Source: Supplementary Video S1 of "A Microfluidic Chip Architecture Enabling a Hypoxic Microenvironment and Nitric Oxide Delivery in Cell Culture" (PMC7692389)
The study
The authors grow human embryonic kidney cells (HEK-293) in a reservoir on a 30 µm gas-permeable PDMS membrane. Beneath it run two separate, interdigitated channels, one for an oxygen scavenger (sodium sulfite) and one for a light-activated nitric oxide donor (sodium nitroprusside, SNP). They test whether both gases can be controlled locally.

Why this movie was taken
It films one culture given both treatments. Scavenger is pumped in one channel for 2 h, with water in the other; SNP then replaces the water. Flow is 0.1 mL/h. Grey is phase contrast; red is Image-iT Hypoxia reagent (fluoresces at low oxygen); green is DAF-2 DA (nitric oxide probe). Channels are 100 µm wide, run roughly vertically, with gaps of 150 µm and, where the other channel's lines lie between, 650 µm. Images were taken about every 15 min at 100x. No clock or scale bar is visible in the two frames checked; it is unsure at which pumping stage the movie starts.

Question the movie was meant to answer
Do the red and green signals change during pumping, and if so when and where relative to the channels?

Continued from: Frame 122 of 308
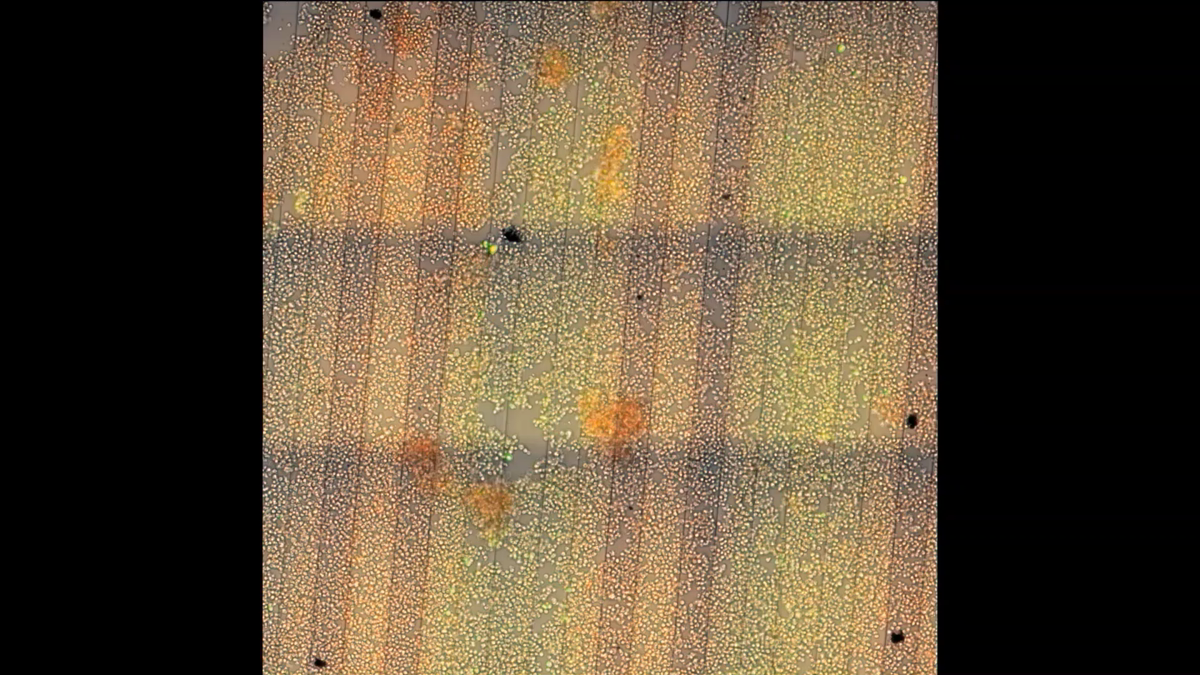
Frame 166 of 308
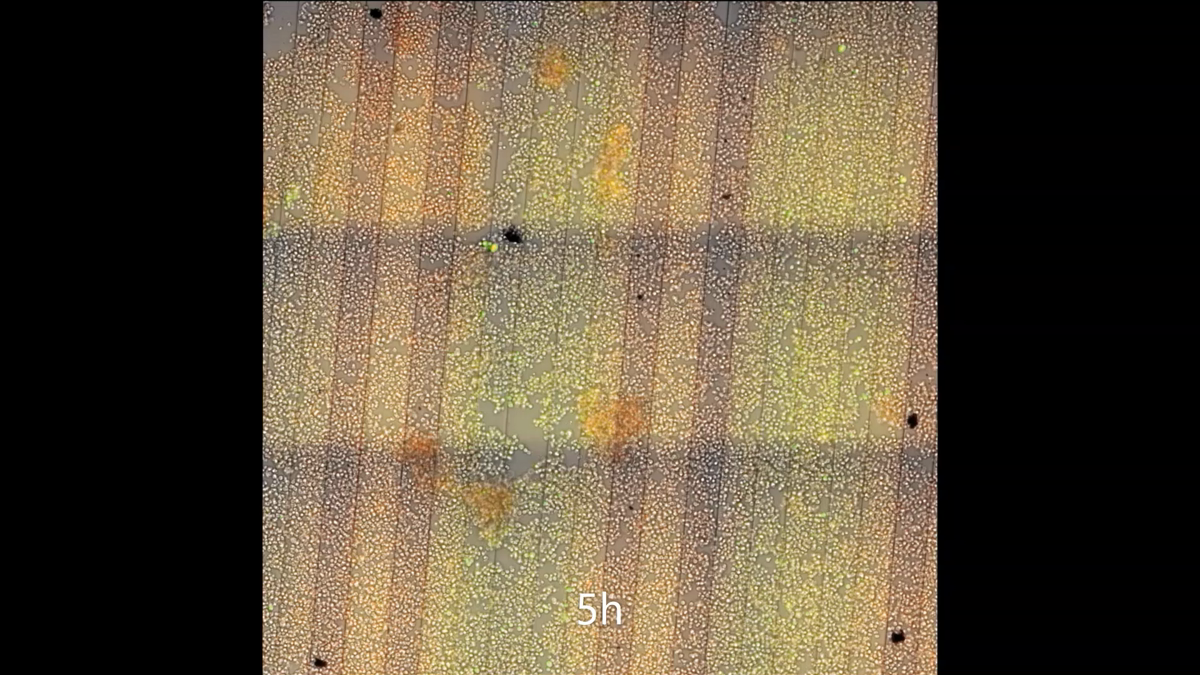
The cells' hypoxia signal is now fading, by about a tenth, while their DAF-2 product holds in the strips and slips slightly beside them, so the two reporters separate further. Hypoxia signal falls in the flanking bands, in the strips and in the clumps, including the large one beside the bare patch. The 5 h label spans several images, and most of the drop comes between two of them. Returning oxygen would fit, because the hypoxia reagent is reversible and the DAF-2 product is not. However, cell-free membrane loses as much of the tint as the cells, so bleaching, dye clearance or channel-specific rescaling probably contributes. NO blocking respiration is unlikely to be the whole cause, as flanking cells with little DAF-2 product dim as well.

Cells in both strips look more DAF-2-dominated, but mainly because hypoxia signal is lost. A small group outside the strips, near the culture's edge, brightens with DAF-2 and changes shape, while a bright cell at the bare patch's rim disappears. These look like stress, dye loss or detachment in individual cells rather than channel-fed NO.

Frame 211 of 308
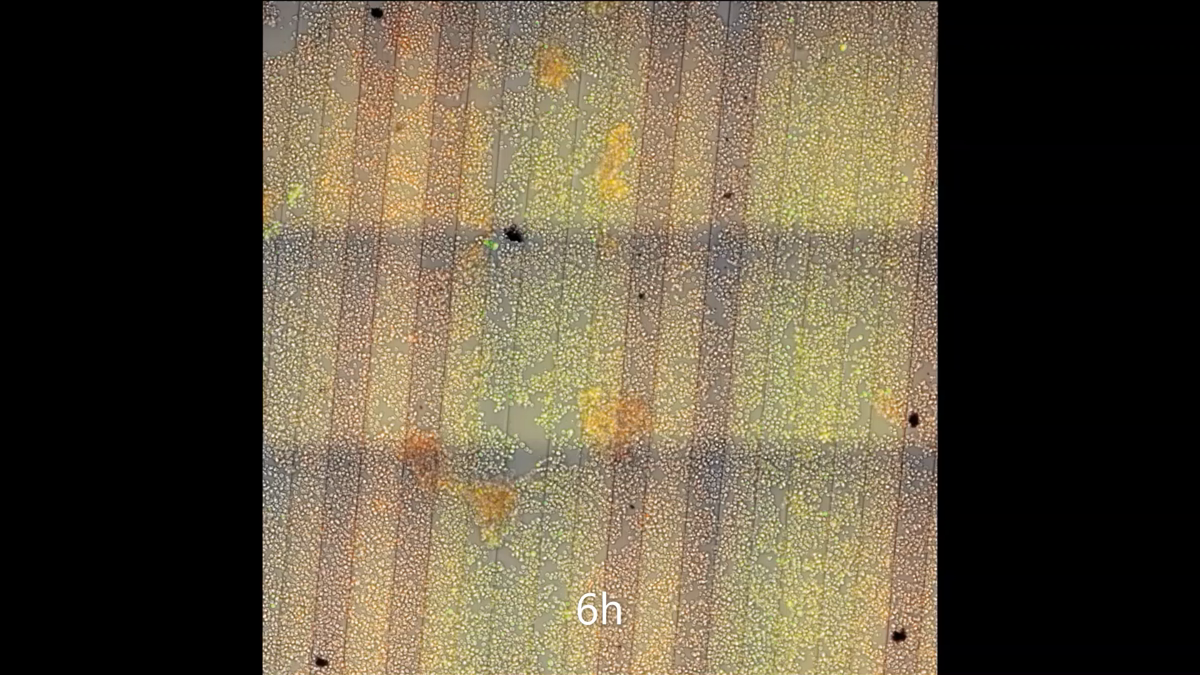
The cells continue to lose hypoxia signal by the 6 h label, while DAF-2 product in the two strips holds without a clear rise. The loss is about a tenth in strips and flanks alike and comes at the latest image. Gradual reoxygenation would fit, but bleaching or scaling remains possible because cell-free membrane pales too. A flat DAF-2 signal could mean slower NO delivery, used-up probe, or production balanced by dye loss.

The layout partly supports the two-source reading: darker bands run in pairs between wall lines, and the DAF-2 strips fill the wide gaps between pairs, where further wall lines run. This matches the interdigitated design, perhaps with sulfite under the pairs and SNP under the strips. Yet both reporters are weaker over the dark bands than in the narrow gap between them, and cells over one pair carry no more hypoxia signal than cells in the neighbouring strip. The flanks are hypoxia-weighted mainly because they have less DAF-2 product, so scavenging there is not shown. The clumps remain the strongest hypoxia sites, consistent with respiration keeping their oxygen low. Beside the dark debris, a very bright cell loses hypoxia signal but keeps its DAF-2 product, as a lasting product would allow.

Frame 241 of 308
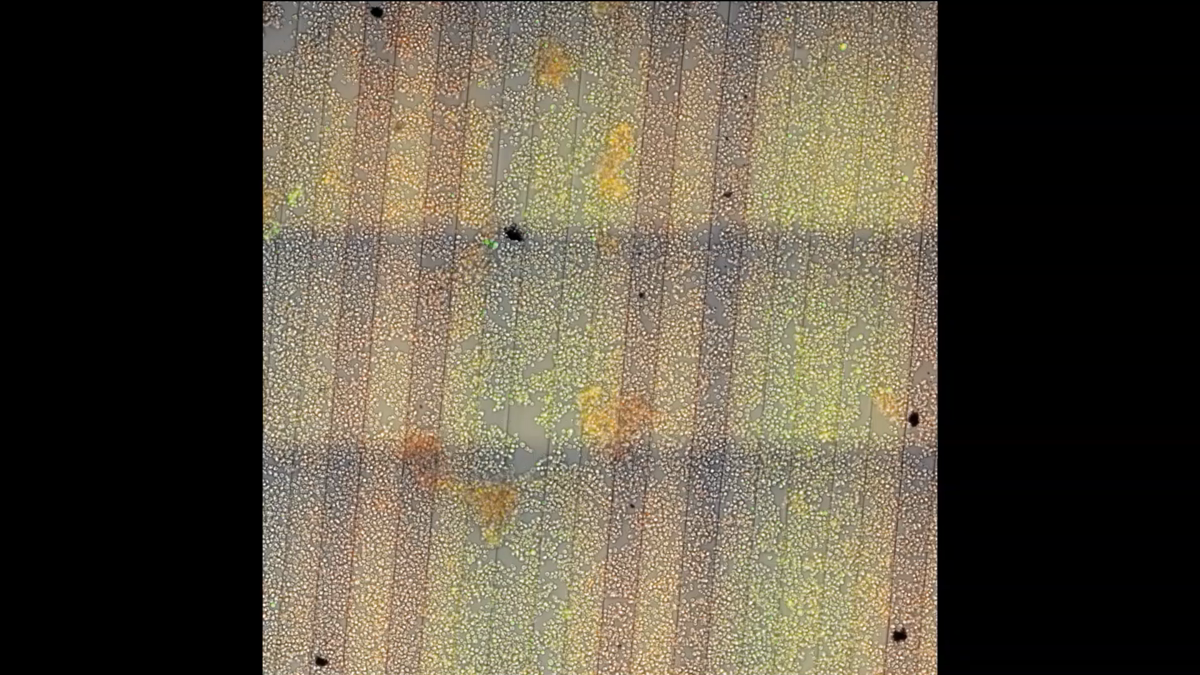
The cells lose more hypoxia signal, and this time DAF-2 product falls with it, each by about a fifth to a quarter. The loss is of similar size in the strips and in the flanking cells, slightly larger toward one culture edge. Reoxygenation could lower the reversible hypoxia signal but not the lasting DAF-2 product, so dye leakage, bleaching or rescaling probably explains much of the shared fading; cell-free membrane fades too. The loss comes in one step as a new image appears, just after the 6 h label disappears, so its sharpness reflects the sampling rather than a sudden response.

The cells keep their positions, and the regional contrast survives: strip cells remain DAF-2-dominated, while flanking cells and clumps keep relatively more hypoxia signal. Respiration and dye stacking probably keep the clumps prominent. The spacing also fits the chip, because the wide gap between band pairs is about four times the gap within a pair, as 650 and 150 µm predict. That supports two separate channel sets beneath the cells, but does not prove which carries sulfite or SNP.

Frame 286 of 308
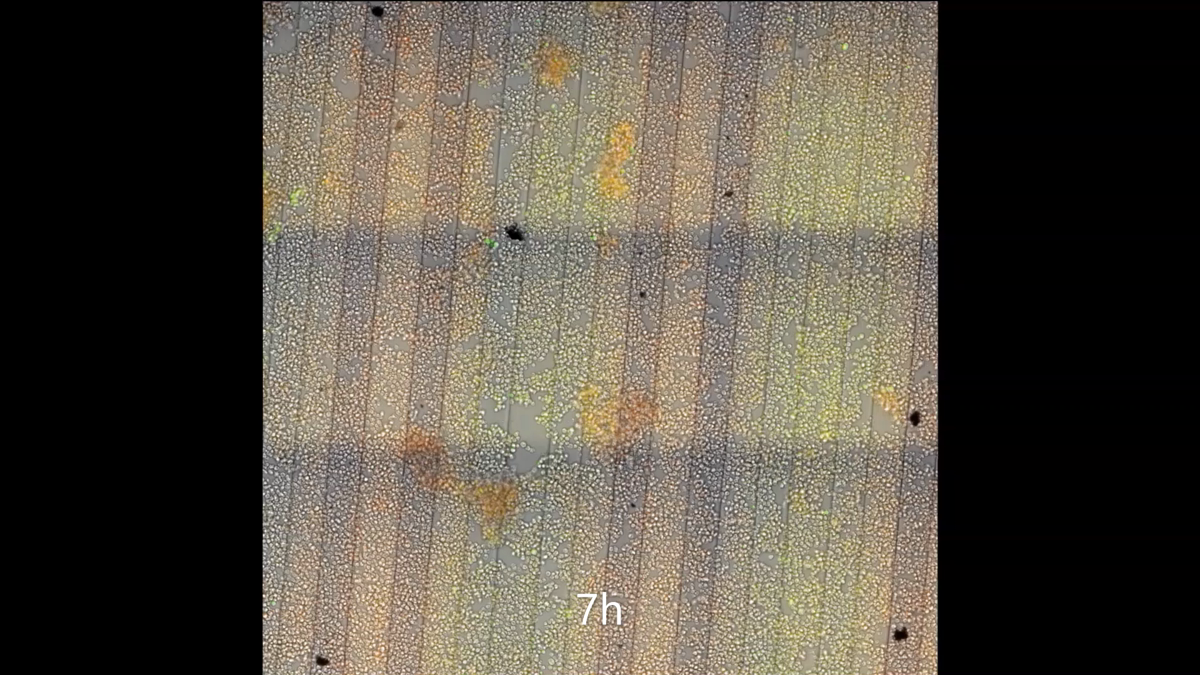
The cells now lose about a quarter of both signals, with DAF-2 product slipping slightly more than hypoxia signal. Flanking cells shift toward a relatively hypoxia-weighted balance, but since hypoxia signal also falls, this is not evidence of renewed oxygen depletion. DAF-2 product is not reversed when NO falls, so leakage from cells, bleaching or rescaling probably outpaces any new NO-dependent production; slower release or used-up probe could contribute. Cell-free membrane loses as much of both signals as the cells do, which points to fading light from outside cells as the main cause. Most of the drop comes in one step within the 7 h label, between images.

The cells stay rounded and in place, so migration does not explain the loss. Clumps keep the strongest hypoxia signal, consistent with their own respiration. The paired dark bands now look greyer, while cells in the narrow gap between them keep a warm hypoxia tint. Both reporters are dimmer over the bands than in that gap, so the bands are probably partly optical and do not mark where oxygen is lowest.

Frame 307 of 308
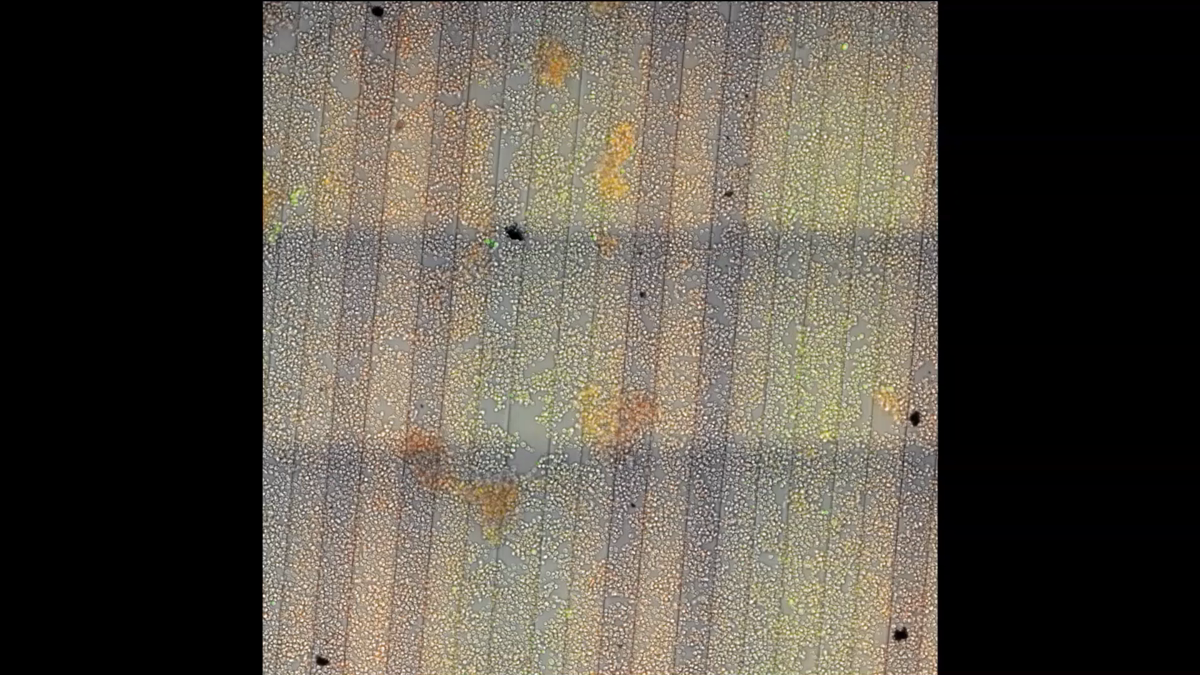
The cells lose a little more of both signals, about 15% in the two strips and slightly more in the flanking bands. DAF-2 product and hypoxia signal fall together, so neither a fall in NO nor a return of oxygen is needed to explain it. New NO-driven production is therefore no longer visibly outpacing dye leakage, bleaching or rescaling. The small loss comes with a new image within the 7 h label, and the label then disappears without a matching change in the cells.

The culture ends with its layout intact: rounded cells hold their positions, strip cells keep relatively more DAF-2 product, and flanking cells stay hypoxia-weighted because they carry less of that product. Clumps remain prominent, probably through respiration and stacked dye. Across the movie, the lasting DAF-2 pattern along the channels fits local delivery of NO better than the brightness changes do, while hypoxia signal itself never settles over one channel set. Without a pumping record, identified channels or untreated controls, neither onset nor recovery can be timed.

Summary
HEK-293 cells respire oxygen supplied through the medium and a gas-permeable membrane. Sulfite below should draw oxygen away, while illuminated SNP should release NO that diffuses upward. The hypoxia reagent is reversible; DAF-2 product is lasting and records accumulated oxidised-NO exposure.

The movie holds each of 21 images for about 15 frames, roughly four per hour label, so it probably spans about 5 h from 3 h on a clock whose zero is unknown. At first, patchy, rounded cells carried widespread hypoxia signal, strongest in clumps. In the third image (frame 31) both signals more than doubled, but cell-free membrane gained as much as the cells, while clumps were replaced and the layer filled in. At frame 61 both fell again, on cells and membrane alike. During the 4 h label DAF-2 product rose by about a third in two channel-aligned strips and a fifth beside them, while hypoxia signal stayed level. Hypoxia signal then declined through 5 and 6 h while DAF-2 product in the strips roughly held; late in the movie both faded together. Falling NO cannot erase DAF-2 product, so leakage, bleaching or scaling is likely. The layer filled in mostly by frame 61 and then largely held its layout.

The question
The movie answers it partly. Both signals change, but most large changes are shared by cell-free membrane and so are not secure cell responses. The firmest result is spatial: DAF-2 signal is even between strips and flanks at the start (frame 1), then about 20% higher in the strips by frame 47, 35% higher by frame 107 and over 40% higher by frame 211. The strips fill the wide gaps between paired dark bands, as SNP lines there would predict. Hypoxia signal gives no such pattern: it is about a tenth higher over the pairs at first, but nearly equal to the strips from frame 61 on, and it is weaker over the dark bands than in the narrow gaps between them. The flanks look hypoxia-weighted because they have less DAF-2 product. Localised scavenging is therefore not shown. The later fall in hypoxia signal could be reoxygenation, but fading or rescaling would also fit. Channel identity, the SNP switch and recovery cannot be established, and a one-frame display fault (frame 121) shows that brightness is unreliable.

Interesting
The clump beside the bare patch is divided near a wall line from its first appearance, and the division sharpens: one side carries more DAF-2 signal, the other stays hypoxia-weighted (frames 47, 211, 307). This could mean that one aggregate experiences two gas environments. Confidence is low to moderate, because channel optics could also divide it. Swapping or omitting channel contents and imaging in three dimensions would test this.

A small group near the culture's edge, outside the strips, changes from hypoxia-weighted to DAF-2-bright and alters shape (frames 47, 107, 211). Failing cells may stop consuming oxygen and oxidise the probe. Confidence is low; a viability dye, respiration measurements and an NO scavenger would separate death from NO exposure.

The bare patch persists while other gaps fill, and most cells remain rounded (frames 1, 47, 307). Local membrane chemistry may prevent attachment, or gas treatment may impair spreading. The persistence is clear; the cause is uncertain. Untreated cultures on matrix-coated and uncoated membranes, with adhesion staining, would test both.

